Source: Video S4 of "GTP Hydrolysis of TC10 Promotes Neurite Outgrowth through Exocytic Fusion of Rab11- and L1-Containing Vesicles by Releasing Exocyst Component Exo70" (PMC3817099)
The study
The authors use live imaging, FRET sensors, knockdown and mutant proteins in neuronal cells (PC12 cells, N1E-115 mouse neuroblastoma cells and rat hippocampal neurons) to ask how TC10, a Rho family GTPase found on vesicles and the plasma membrane, acts in membrane trafficking during neurite outgrowth.

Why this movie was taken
It is part of characterising the vesicles that carry TC10. Rab11 is a key regulator of recycling pathways. A live N1E-115 cell expresses mTFP-TC10 (caption: cyan; it looks green in the frames) and mCherry-Rab11 (magenta); where both signals are strong the merge looks white. Cells were serum-starved for 6 h before imaging, a condition in which they grow long neurites and wide growth cones. Single merged panel showing a growth cone. One frame about every 10 s, 91 frames; the printed clock runs from 00:00 to 15:07, apparently min:s. The caption gives a 5 µm scale bar, but none is evident in the frames checked.

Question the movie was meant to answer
How are TC10 and Rab11 distributed relative to each other in a growth cone, and how do their signals move over time?

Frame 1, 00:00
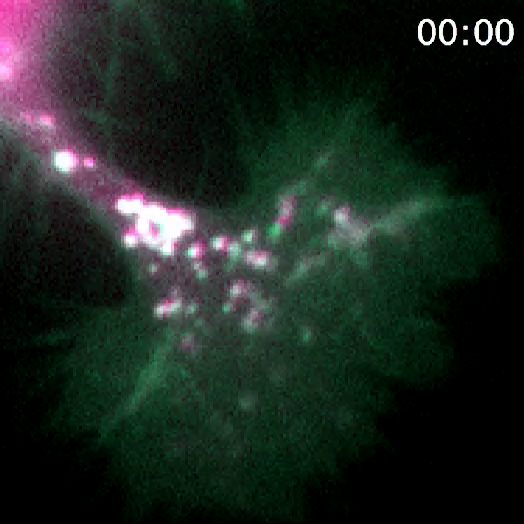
A growth cone enlarges its surface by adding membrane. Carriers arrive from the neurite along microtubules, gather in the central domain and can fuse with the plasma membrane, while endocytosis returns membrane to endosomes. In other cells, Rab11 marks recycling endosomes and helps send their cargo back to the surface. TC10 is lipid-anchored and sits on both vesicles and plasma membrane. The movie asks whether TC10's vesicles belong to the Rab11 pathway, and whether the two proteins travel together.

In this serum-starved cell the growth cone is already broadly spread, and its membrane carriers are concentrated toward the neurite. TC10 and Rab11 are both strong in a packed cluster at the growth cone neck, probably a store of recycling endosomes, though saturation there hides individual vesicles and their relative content. Separate puncta scatter through the central domain. Most carry both proteins, but a few are richer in TC10, so the overlap is incomplete; small side-by-side offsets may only reflect vesicle movement between channel exposures. The thin peripheral lamella has few puncta and a weak, continuous TC10 signal with little Rab11, as expected for TC10 in the plasma membrane. Its brighter radial streaks are probably folds or actin-rich ribs. One frame cannot show direction of transport or fusion.

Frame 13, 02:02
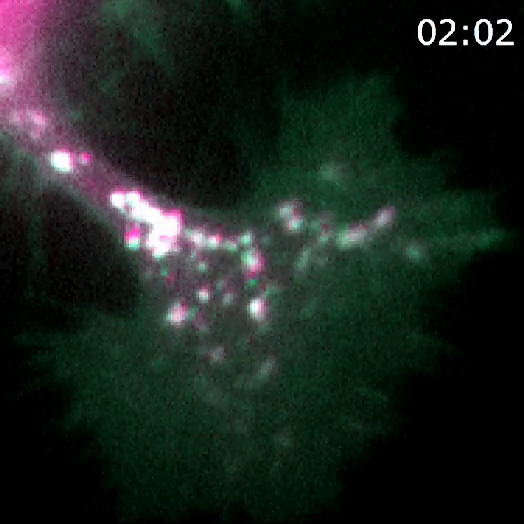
TC10 and Rab11 now look like they share moving carriers rather than merely crowding the same area. A dual-positive punctum moves outward along the distal rib in roughly the first 40 s, then stays near the same spot through 02:02 with both signals present. A second one crosses the central domain quickly: both signals start together at 01:01, Rab11 lies well ahead of TC10 at 01:11, and by 01:21 a bright dual-positive carrier sits at the domain's outer edge, where it stays. This fits one fast carrier caught between channel exposures. Microtubule-based runs followed by tethering or capture are plausible, but neither the tracks nor a motor is labelled.

Elsewhere, carriers rearrange while remaining mostly dual-positive. An elongated structure near the upper lamella resolves into two puncta, through either separation of neighbours or fission. The neck cluster changes shape but persists, consistent with a retained endosomal store. I see no clear fusion with the plasma membrane.

Two of the TC10-bearing ribs fade within about a minute or so, while another sharpens toward the distal edge. This fits transient membrane folds or actin-supported ruffles. The margin remodels locally without clear overall advance.

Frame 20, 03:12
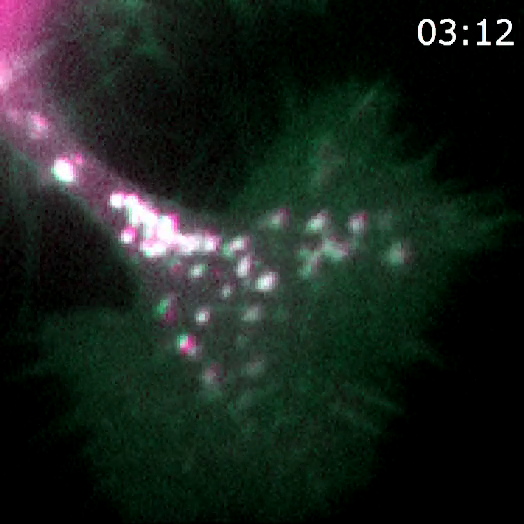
The two proteins stay together on carriers that move in different ways, which strengthens the case for a shared recycling compartment. On the lower flank of the central domain, a dual-positive carrier moves outward until about 02:32, with Rab11 mostly ahead of TC10 at 02:22, then nearly halts. Its two signals then overlap and separate by turns, in changing directions. This argues against a fixed channel misalignment and fits movement between exposures, or two closely apposed endosomes.

Meanwhile, the carriers farthest out creep back toward the neck, including the one on the distal rib previously described as parked. Their slow, shared drift could reflect coupling to retrograde actin flow or dynein-driven motion. Behind them, carriers form a branched cluster, either touching vesicles or a tubular endosome.

Near the neck, a chain of carriers becomes a nearly continuous extension of the store, probably through local gathering; fusion cannot be resolved. TC10-bearing membrane makes sharper spikes along the upper and distal margin, consistent with actin-supported protrusions, without broad advance.

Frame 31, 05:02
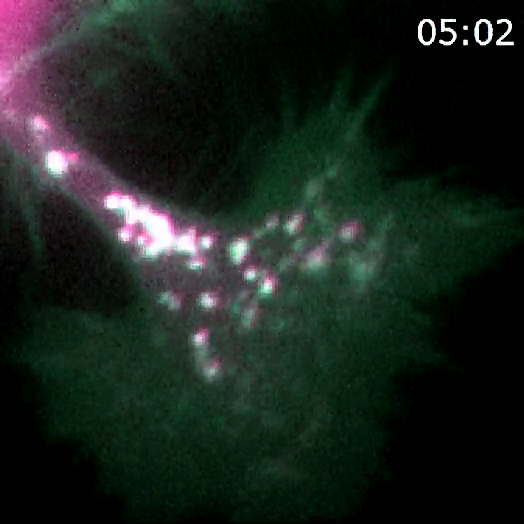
The carriers now show fast, reversible traffic on top of a slow rearward drift, and most still carry both proteins. By about 03:52–04:02, the branched cluster stretches into an elongated TC10/Rab11 structure aligned with the distal-rib carrier, then breaks up into separate patches. This could be a tubular recycling endosome pulled out and severed, or vesicles briefly lining up. The chain beside the neck also separates into puncta, so that gathering was temporary.

In the central domain, a dual-positive carrier steps neckward onto a fainter one at 04:02, with Rab11 ahead of TC10, and the joint spot then barely moves until about 04:42. Rab11 thus leads on a neckward step too, which fits movement between exposures better than a fixed offset. The distal-rib carrier creeps a little farther neckward and stays compact with both proteins. The carrier that had been farthest out creeps back more and spreads into a diffuse, TC10-rich patch; dispersal, defocus or Rab11 loss could explain this, and it does not demonstrate fusion.

TC10-bearing membrane forms long upper spikes as the lamella beside them withdraws, suggesting filopodia or retraction fibres rather than net growth.

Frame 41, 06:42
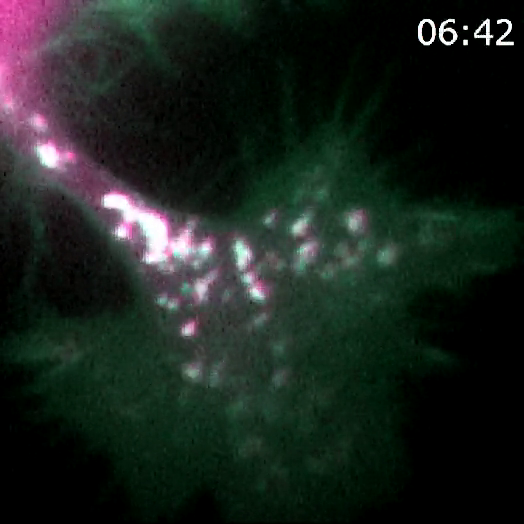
Carriers are being resupplied to the outer central domain while others hold in place, and both proteins follow the same stop-and-go pattern. From 05:22 to 05:52 a faint dual-positive carrier appears to run outward into the lower lamella, and a punctum remains near there at 06:42. During the run its TC10 and Rab11 signals separate along the direction of travel, supporting movement between exposures rather than different carriers. A microtubule run followed by a pause is plausible.

Nearer the neck, three carriers draw into a row that persists through 06:42, perhaps held along one microtubule or joined as a tubule. On the lower flank, two carriers meet at 06:13 and part again, which fits brief contact rather than lasting fusion.

The diffuse distal patch condenses by about 05:12–05:32, stretches outward from 05:52, and by 06:42 resolves into a compact dual-positive punctum at its outer end with fainter patches behind. A tubule or several vesicles separating explains this better than defocus alone, and lasting Rab11 loss becomes unlikely. The neck store persists. The upper lamella withdraws between spikes while the lower-distal margin edges outward, so the growth cone is shifting its area rather than simply shrinking.

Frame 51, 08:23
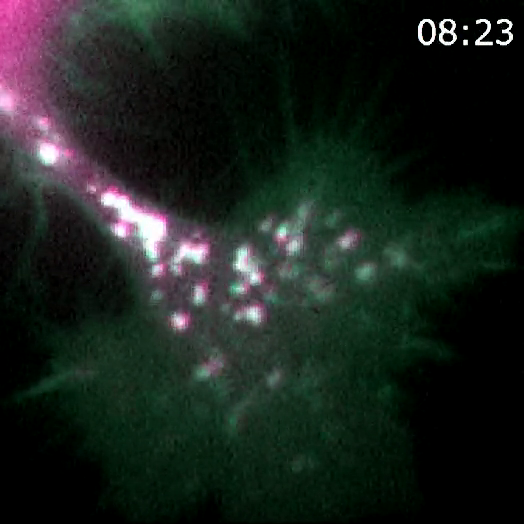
The growth cone's shared TC10/Rab11 compartment keeps remodelling, with clusters forming and coming apart while the neck store persists. The row near the neck straightens by 07:02, bends at its outer end by 07:33 and breaks by 07:53. Its upper part stays put, while a dual-positive carrier settles farther out and barely moves again. This could be scission of a tubule or separation of touching vesicles; either way, the row was not a permanent unit.

Thin, linear TC10-bearing structures appear briefly beside the row at 07:13 and between it and the neck around 07:53–08:03. Another, curved and richer in TC10, lies in the lower lamella at 08:23. These are probably short-lived tubules or carriers smeared by fast movement, so their weak Rab11 signal does not establish a separate pathway.

Several outer carriers creep neckward again, keeping both proteins, consistent with retrograde flow or motor-driven return. A TC10-bearing spike sharpens on the lower-flank lamella, probably an actin-supported fold. No fusion is evident.

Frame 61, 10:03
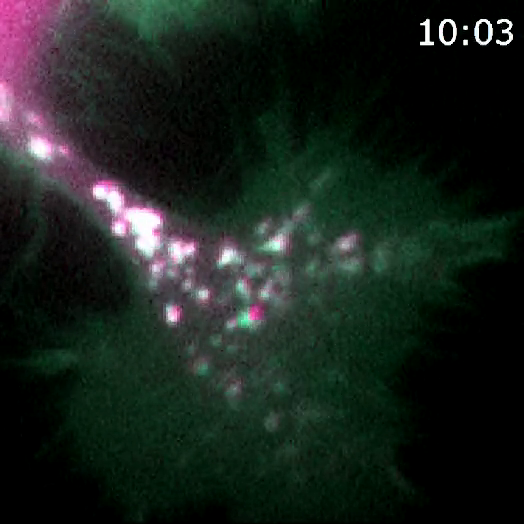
The shared TC10/Rab11 compartment now moves membrane outward in the lower lamella and bridges carriers on the upper side. In the lower lamella, a closely spaced pair of dual-positive carriers separates after 09:13; one lags while the other moves distally, and a third ahead of them also moves out. This slow spread, while distal-rib carriers creep neckward, argues against one uniform flow and suggests local motor-driven movement.

On the upper side, an elongated punctum already lies distal to a bright carrier at 09:13. By 09:33 a thin, TC10-rich bridge links the two; it fades by 10:03, when the distal segment sits slightly nearer the carrier. A recycling tubule linking two endosomes is plausible, but vesicles in a row could look alike, and scission is not resolved.

The hooked central cluster breaks into separate puncta. A long-parked carrier shows TC10 and Rab11 side by side at 10:03, probably a sudden move between exposures, though sorting into subdomains or two neighbouring vesicles remain possible. The neck store persists, but its bright area is roughly a fifth smaller than at 05:02 and it sits closer to the cell body. No fusion is evident.

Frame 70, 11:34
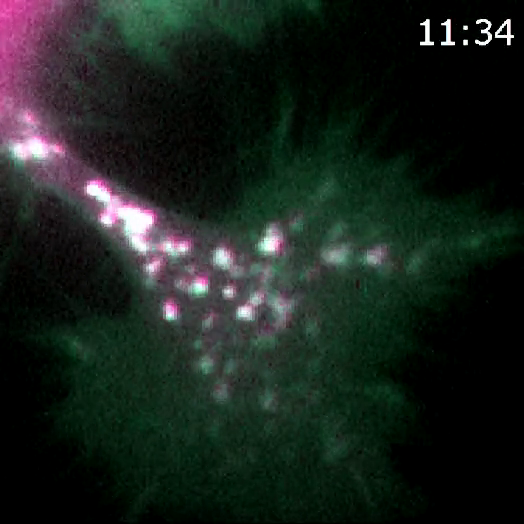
The central domain is being fed by carriers that step outward from near the neck. One shows Rab11 ahead of TC10 at 10:14, lies farther out with both signals aligned at 10:24, shows the same order at 10:34, and by 10:44 appears to have joined the long-parked carrier. At 11:24 the pattern repeats just outside the store, and by 11:34 a bright dual-positive carrier sits farther along that line, where a fainter one had been. Quick outward steps caught between exposures, probably on microtubules, explain both. The parked carrier's signals rejoin by 10:14, which favours a brief movement over lasting sorting.

From it, a dual-positive arc builds back toward the upper carrier by 10:44, persists through 11:24 and loosens by 11:34 into puncta and a faint curved patch. A recycling tubule breaking up, or vesicles lining one track, could explain this. The upper carrier's thin bridge is gone by 10:24, while the distal segment remains separate.

On the distal rib, a carrier shifts outward until 11:04 and stops. The outermost lower-lamella carrier instead creeps neckward, reversing its earlier advance, so the transport there is bidirectional. No fusion is evident.

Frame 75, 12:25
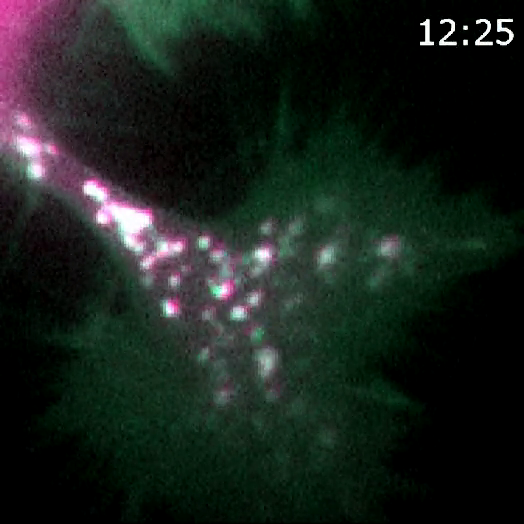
Membrane is now moving from the long-parked carrier into the lower central domain. The curved patch beside that carrier draws into an elongated TC10/Rab11 structure at 11:45, condenses into a punctum farther out by 11:55, and slows after 12:04, when a thin trail still links the two. A TC10-rich punctum is left on that line by 12:15. A recycling tubule pulled out and broken fits, as do several vesicles following one microtubule.

Nearer the neck, TC10 and Rab11 briefly look like separate puncta at 11:55, with Rab11 farther out. At 12:04 bright TC10 again trails a Rab11-rich signal, now at the parked carrier. This fits a fast outward carrier caught between exposures better than sorting, though exchange cannot be excluded. By 12:25 a bright dual-positive carrier lies back toward the neck, perhaps the same one returning.

The upper carrier breaks into smaller puncta, while the outer distal-rib carrier shifts slightly outward. The neck store persists, and no fusion is evident.

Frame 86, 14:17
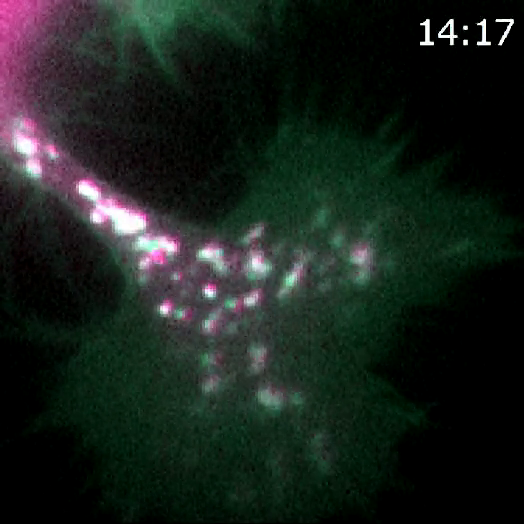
The central domain keeps passing shared TC10/Rab11 membrane outward by short, fast steps, and one carrier now steps back. A dual-positive carrier appears distal to the central pair by 13:05, probably having jumped out from beside it, then nearly halts until 13:36, as expected for a microtubule run and pause. At 13:46 TC10 marks a point partway toward the upper carrier while Rab11 has already reached a fainter spot beside it, and by 13:57 a bright dual-positive carrier sits there. The carrier has thus moved back, with Rab11 again ahead, as exposure of TC10 before Rab11 would give. It may have met the thin, TC10-rich process the upper carrier extends at 13:36. By 14:07–14:17 the spot is an elongated dual-positive structure, probably a tubule or carriers in contact.

In the lower domain, the elongated structure lengthens until 13:05, then resolves by 13:25 into a compact distal carrier and a fainter proximal patch. Tubule scission or vesicle separation would both fit.

The outer distal-rib carrier reverses and creeps neckward, while the one behind it fades into weak patches through dispersal or defocus. Upper-margin spikes sharpen without clear advance. The neck store persists, and no fusion is evident.

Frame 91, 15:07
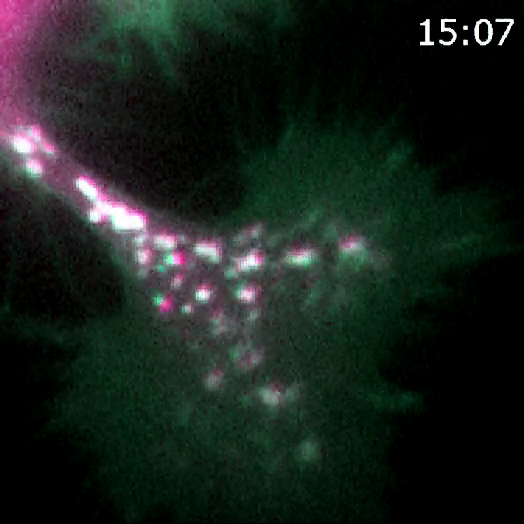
To the end, the growth cone keeps reshaping a compartment that TC10 and Rab11 share, drawing it out and condensing it again. The elongated structure beside the upper carrier bends at 14:27, then condenses by 14:37 into a compact dual-positive carrier that lengthens again by 15:07. Holding an extended shape across successive frames makes motion smear less likely and favours a tubule or a row of vesicles. In the central domain, a string of puncta becomes continuous at 14:37, then breaks into puncta by 14:47, probably by scission or separation.

In the lower lamella, a dual-positive carrier appears to back toward its inner neighbour by 14:47 and return outward by 15:07, as if reversing on a microtubule. At 15:07, two carriers near the neck show Rab11 ahead of TC10 while neighbours stay aligned, again suggesting movement between exposures.

The neck store remains, but its bright area is now about two-fifths smaller than at the start in TC10, and about a third smaller in Rab11, and it lies closer to the cell body. Some of it may have been passed to the central domain, though that transfer is not shown as a balance. No fusion is evident. Shared movement places most vesicular TC10 on Rab11 carriers, but does not show delivery to the surface.

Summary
Growth cones draw on mobile endosomal carriers to redistribute membrane and surface proteins. In this serum-starved N1E-115 cell, TC10 and Rab11 were packed in a store at the neck and scattered on carriers through the central domain, while the thin lamella carried weak TC10 and little Rab11.

Carriers paused, made short runs and reversed. Outward runs crossed the central domain at 01:01–01:21 and 10:14–10:44 and entered the lower lamella at 05:22–05:52; other carriers stepped back at 04:02 and 13:36–13:57. From 09:13 lower carriers spread outward while distal-rib carriers moved back, so no single flow explains all the motion. Microtubule motors probably drive the runs, and actin flow may contribute to the slow return.

Clusters repeatedly elongated and broke up, notably at 03:52–05:02, 10:34–11:34, 11:45–13:25 and 14:07–15:07, as recycling tubules or lined-up vesicles would. The neck store remained but thinned, losing about two-fifths of its bright TC10 area. The margin made and lost TC10-bearing spikes; the upper lamella withdrew by mid-movie while the lower-distal edge pushed out, with no net gain in area. I saw no clear fusion.

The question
The movie answers this well for distribution and shared movement, and not at all for function. Outside the neck store, nearly nine in ten of the clear TC10 puncta had a Rab11 punctum beside or on them, against under two in ten when one channel was shifted, and the reverse overlap was just as high. The two signals follow the same outward runs, pauses and returns (01:01–02:02, 05:22–05:52, 10:14–10:44, 13:36–13:57). TC10 also occupies lamella and spikes where Rab11 is weak, so the overlap is compartment-specific. Some TC10-rich puncta and linear structures appear (00:00, 08:23, 12:15), but motion or dim Rab11 could explain them. Saturation hides the neck store's composition. Overlap with Rab11 does not exclude other endosomes: in neuronal dendrites TC10 overlaps strongly with Arf6 endosomes (PMC4451724). Colocalization does not show that Rab11 drives TC10 transport, and neither cargo delivery nor membrane fusion is demonstrated.

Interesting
1. The neck store and a bright punctum in the neurite shift toward the cell body, mostly after about 04:00, by roughly a tenth of the growth cone's width or less, and the soma's border appears to recede too. The central lamella stays in place. This looks more like the neurite and soma pulling back than vesicles being transported; I am sure of the shift, not its cause. Track the store with microtubule and substrate markers, then inhibit dynein or myosin II.

2. During fast steps Rab11 lies ahead of TC10, both on outward steps (01:11, 10:14, 11:24) and on backward ones (04:02, 13:46). An offset that follows the direction of travel points to TC10 being exposed first, making it a crude speed readout; sorting into subdomains is less likely. The split at 10:03 does not fit so simply. Simultaneous two-channel imaging, or swapping exposure order, would decide.

3. TC10 brightens in transient ribs and spikes with little Rab11 (00:00, 05:02, 08:23). This may be just folded membrane, or local TC10 enrichment linked to actin; I am sure of the pattern but not of enrichment. Compare TC10 with a neutral membrane marker and F-actin, and map its activity by FRET.

